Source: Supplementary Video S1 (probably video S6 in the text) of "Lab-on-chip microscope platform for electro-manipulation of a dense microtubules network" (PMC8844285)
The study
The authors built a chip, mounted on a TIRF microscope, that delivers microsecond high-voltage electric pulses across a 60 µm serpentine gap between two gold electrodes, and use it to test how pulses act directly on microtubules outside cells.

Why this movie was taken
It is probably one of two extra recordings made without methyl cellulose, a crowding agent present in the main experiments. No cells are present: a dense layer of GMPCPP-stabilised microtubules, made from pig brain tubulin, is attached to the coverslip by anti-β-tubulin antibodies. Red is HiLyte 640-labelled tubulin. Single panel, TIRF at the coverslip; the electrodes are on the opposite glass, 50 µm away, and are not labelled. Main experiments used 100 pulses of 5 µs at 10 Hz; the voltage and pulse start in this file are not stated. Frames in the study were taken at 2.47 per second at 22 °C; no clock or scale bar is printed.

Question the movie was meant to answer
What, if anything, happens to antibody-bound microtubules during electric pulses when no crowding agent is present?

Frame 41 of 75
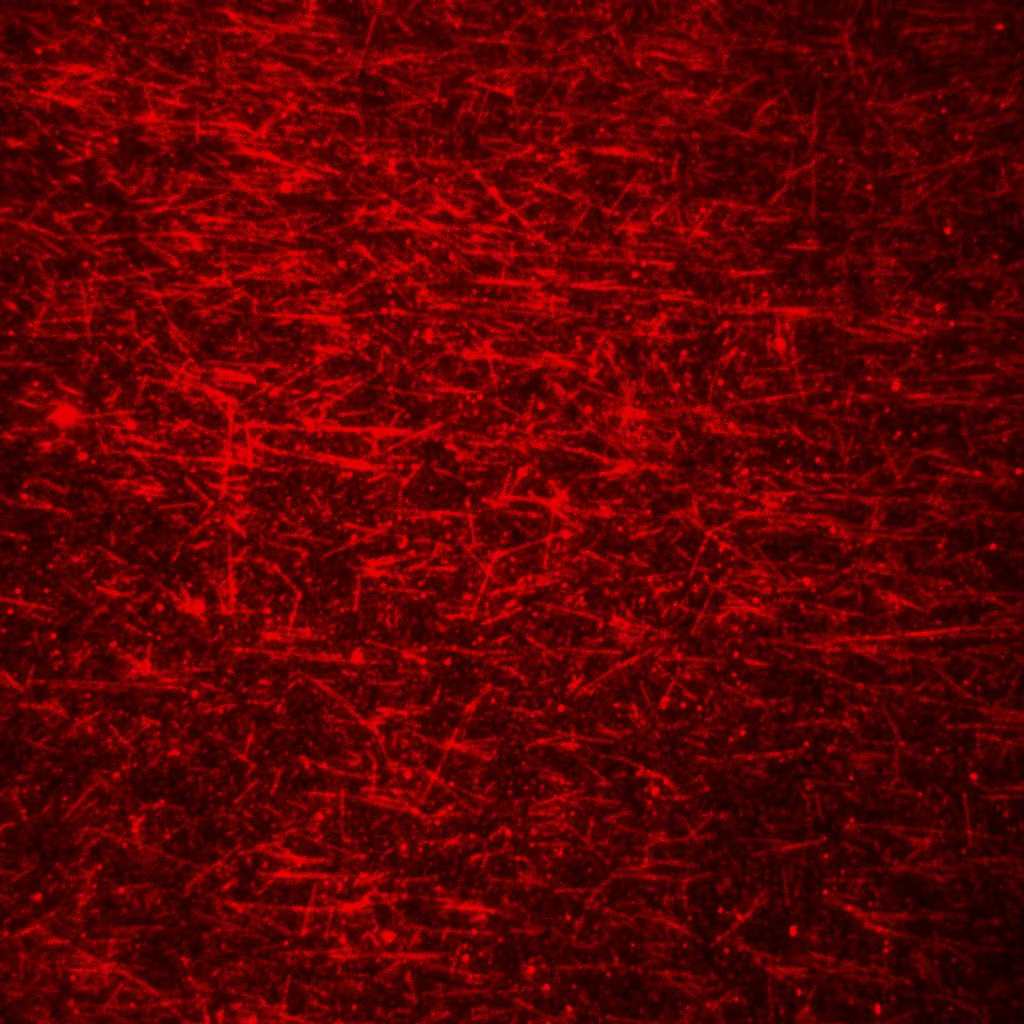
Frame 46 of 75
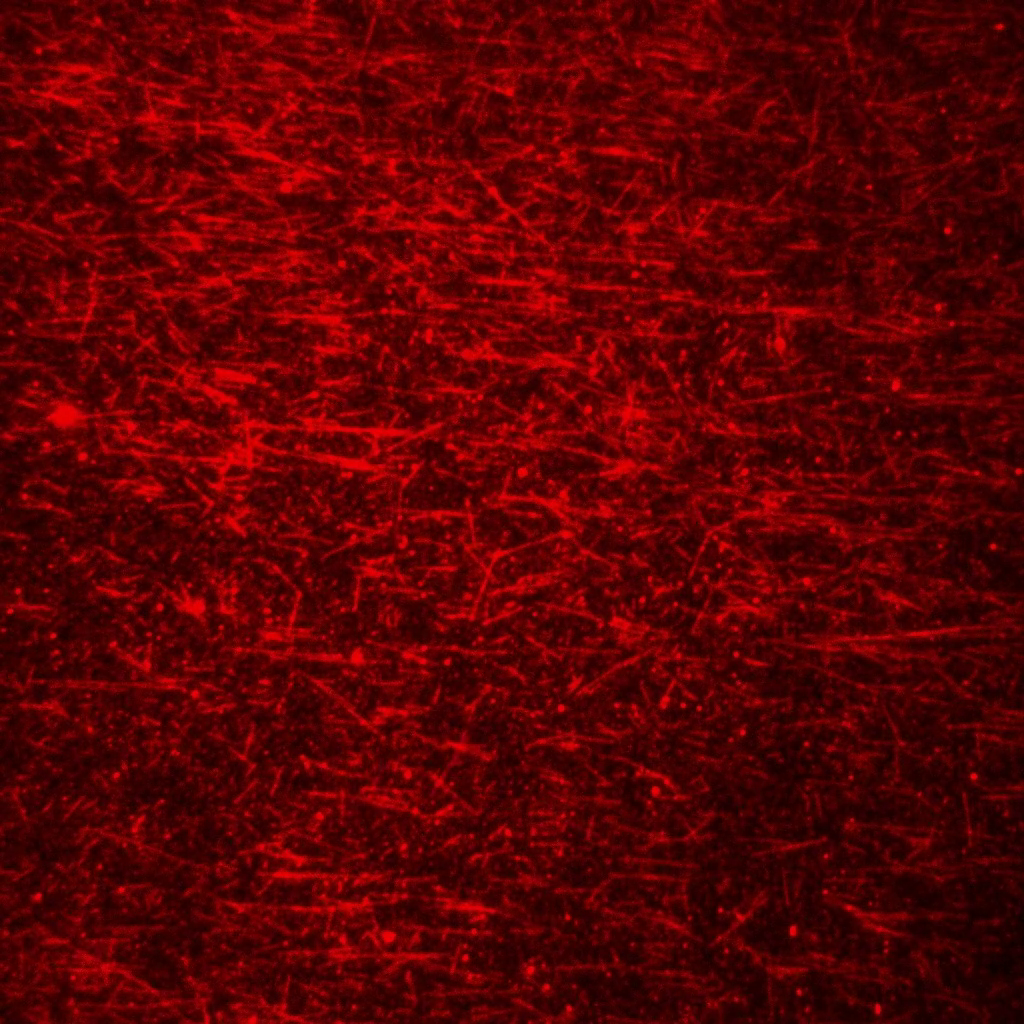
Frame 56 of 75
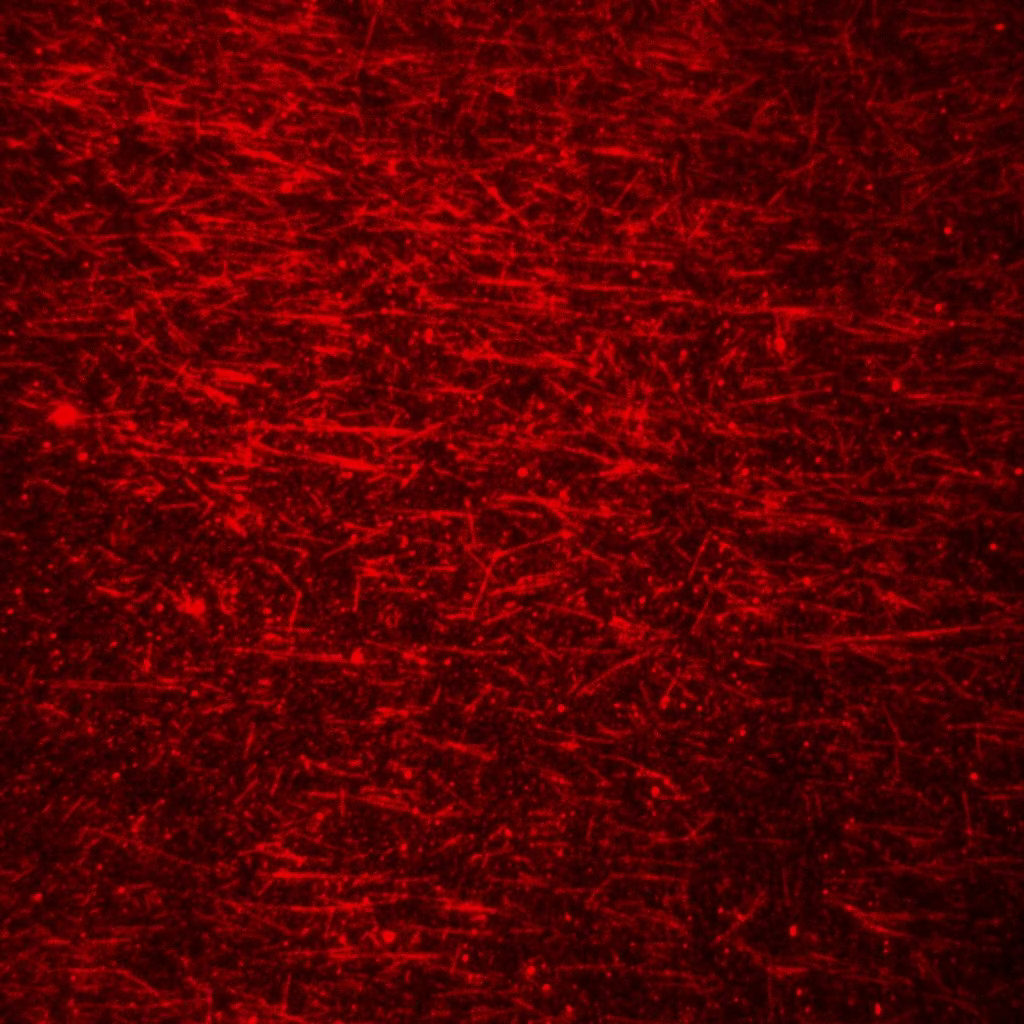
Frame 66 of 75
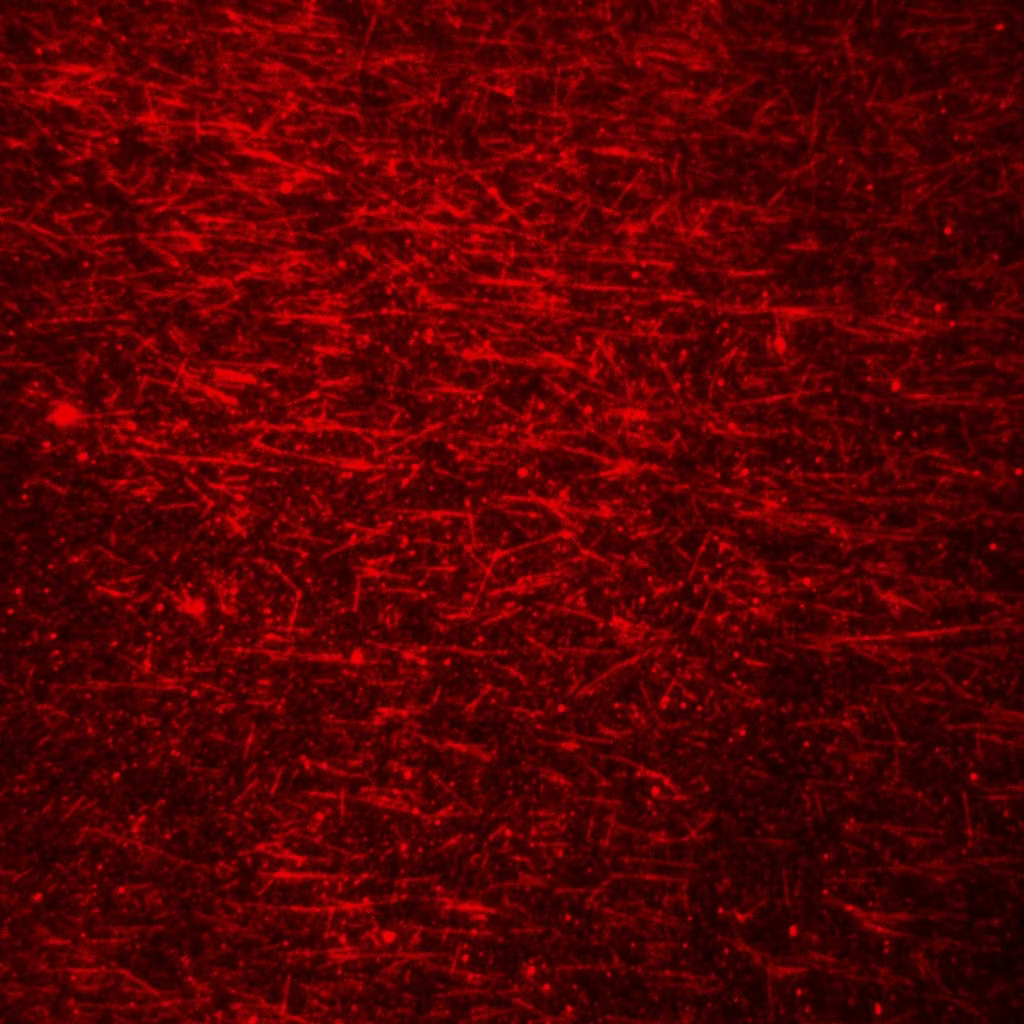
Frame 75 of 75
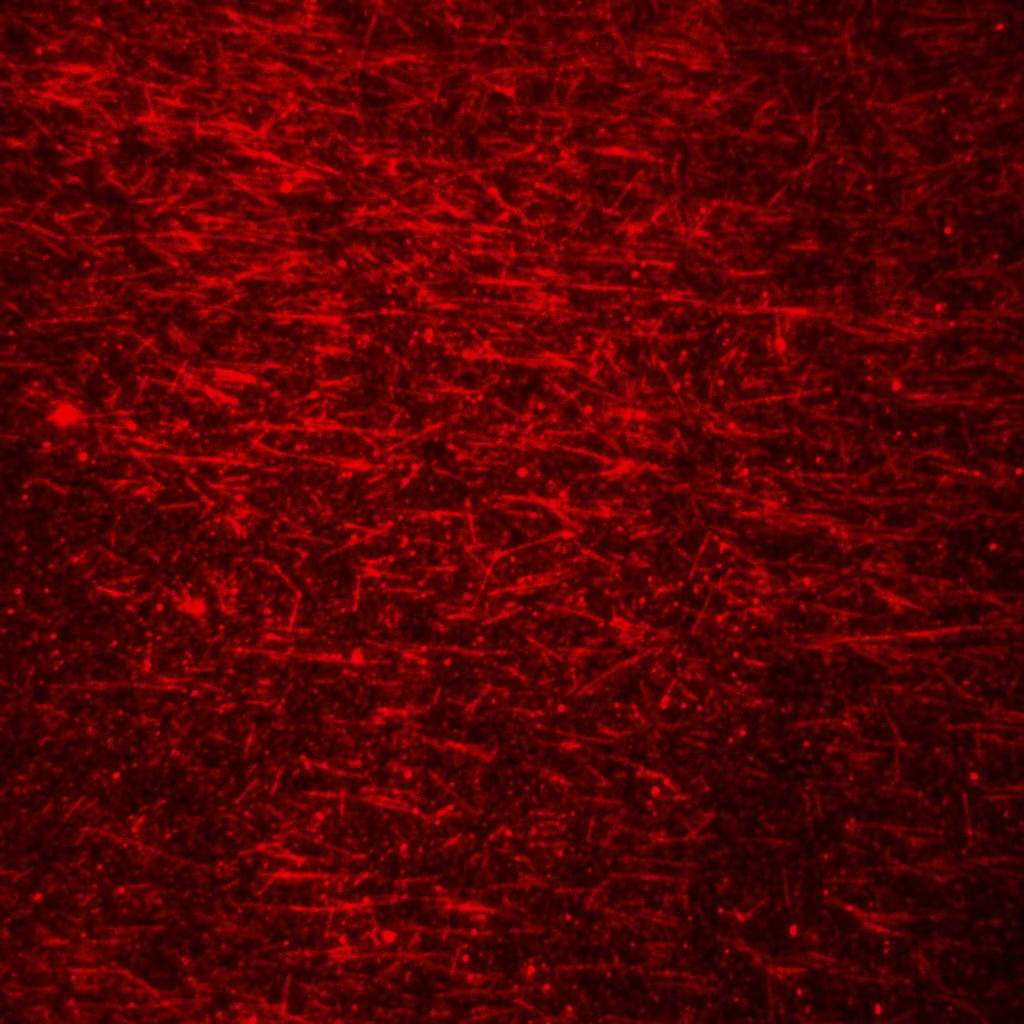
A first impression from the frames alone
A band of the mat is nearly spared, and it may be confounded with the orientation bias. Seen: the dense, well-aligned side looks almost the same at frames 1 and 75, while the disordered part thins clearly. The earlier notes give about 3 to 5% loss in the band against 16 to 29% over most of the rest. The spared side also appears richest in aligned filaments, a point the notes did not test. Inference: position beneath the serpentine gap, antibody density, mutual entanglement and alignment could each cause the sparing, and either pattern could partly produce the other.

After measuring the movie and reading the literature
Position, not alignment, spares a microtubule band
When strong electric pulses strip microtubules off glass, the top strip of the picture keeps most of its filaments because of where it lies, probably outside the gap between the electrodes, and not because its filaments are denser or better aligned.

Is a nearly spared band of the microtubule mat a positional effect, or a by-product of denser or better aligned filaments? Position is supported in 2 of 2 movies. Its physical cause is untested, because neither electrodes nor antibody can be seen.

The band is real. The movie is steady for about 38 frames, then thins. The top quarter loses 3-6% of its brightness, most of the rest 8-18%. With duplicates removed, 22 of 428 filament pieces are lost in the top band and 250 of 948 in the lossy zone. Before the pulses, the same measure finds no loss. The spared side is not the denser side by segmented pieces, and is only modestly better aligned.

The suggested confounding is small. Giving the lossy zone the band's angle mix raises survival only from 0.743 to 0.759. Local density has no independent effect. A block test that allows for clustering and adjusts for angle still favours the band in both movies, ranking 1 of 256 and 7 of 256 against shifted maps. Angle has a separate effect: steep pieces are lost more often inside and outside the zone. Neighbourhoods that are both dense and aligned do lose somewhat less than sparse, disordered ones, but those inside the zone still lose more than sparse, disordered ones outside it.

The second movie speaks against entanglement. Its filaments are sparse, yet 22 of 179 are lost above and 104 of 238 within its zone. The border from either movie also separates losses in the other.

The electrode gap is the likeliest cause, but inferred. Fitted strips are about 60 um wide, the gap width. That match is weak: bootstrap ranges are broad, a single upper edge fits almost as well, and just below the main strip the other movie lost 3 of 8 pieces where sparing was predicted. My field calculation falls only to 80% at the gap edge, so a threshold or an offset gap is also needed. Patchy antibody or another positional factor remains possible.

The paper already holds the idea: an 'unaffected' background area with a drawn border, a change map near zero beyond it, and intact filaments beyond the electrode edges in Figs 3 and 4. It does not map the files without methyl cellulose. The finding is an expected consequence of the chip. What is left is a useful negative: the band and the angle effect are largely separate.

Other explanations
(a) Orientation makes the band (about 4%): angle explains about 8% of the survival gap in main and none in the other movie. Angle does have its own effect: inside the lossy zone steep pieces lost 87/249 against shallow 101/509 (main) and 37/58 against 26/118 (other). It is also present in the spared band (13/80 against 7/277; 12/52 against 7/78). So the two patterns add; neither makes most of the other.

(b) Density or entanglement protects (about 3%): density null in both movies, and the sparse movie with few crossings has the same spared zone. Against my reading: dense, aligned neighbourhoods lose somewhat less than sparse, disordered ones inside (0.21 against 0.29; 0.34 against 0.52) and outside (0.04 against 0.10; 0.08 against 0.12). Yet dense, aligned inside still lose more than sparse, disordered outside.

(c) Patchy antibody, flow or another positional cause not imaged (about 13%): cannot be tested here. It would need nearly the same border in two recordings, listed as different days if these are S6 and S7. A feature fixed to the microscope field could do this.

(d) Illumination, bleaching or automatic camera adjustment (about 3%): pre-pulse change is flat, the drop starts abruptly, and whole pieces vanish locally.

(e) Replenishment by filaments swept to the band (about 2%): no zone brightens.

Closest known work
PMC8844285 (source, opened): same chip and the same rule that filaments beyond the gap stay; it shows this with methyl cellulose. Left as new: only the counts for the two files without it, and that the border survives control for angle and density.
PMC10873870 (opened at selected passages): simulated field-driven detachment of kinesin from tubulin with field direction varied; a different bond and no spatial border.
PMC5259788 (not opened): pulses disrupt microtubules in cells.
PMC7281591 (not opened): review of cytoskeletal disruption after pulses in cells.
Searches 21, 23, 25 and 31 returned no in vitro paper on where microtubules detach under pulses; search is limited to titles and abstracts of open papers.

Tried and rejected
Pixel-level ridge retention by row: angle labels swapped and noise pixels included; replaced. Pieces counted twice through overlapping angle bins: 1588 to 1408 and 522 to 418 after removal, same result. Density, brightness and length as causes: no independent effect. Two-edged strip as proof of the gap: withdrawn, since one edge fits nearly as well. Smooth loss profile: centres d=631 [576,732] and 619 [558,716] px; hard edge against smooth fall not decided. Antibody density, chip shift and electrode registration: cannot be tested here.

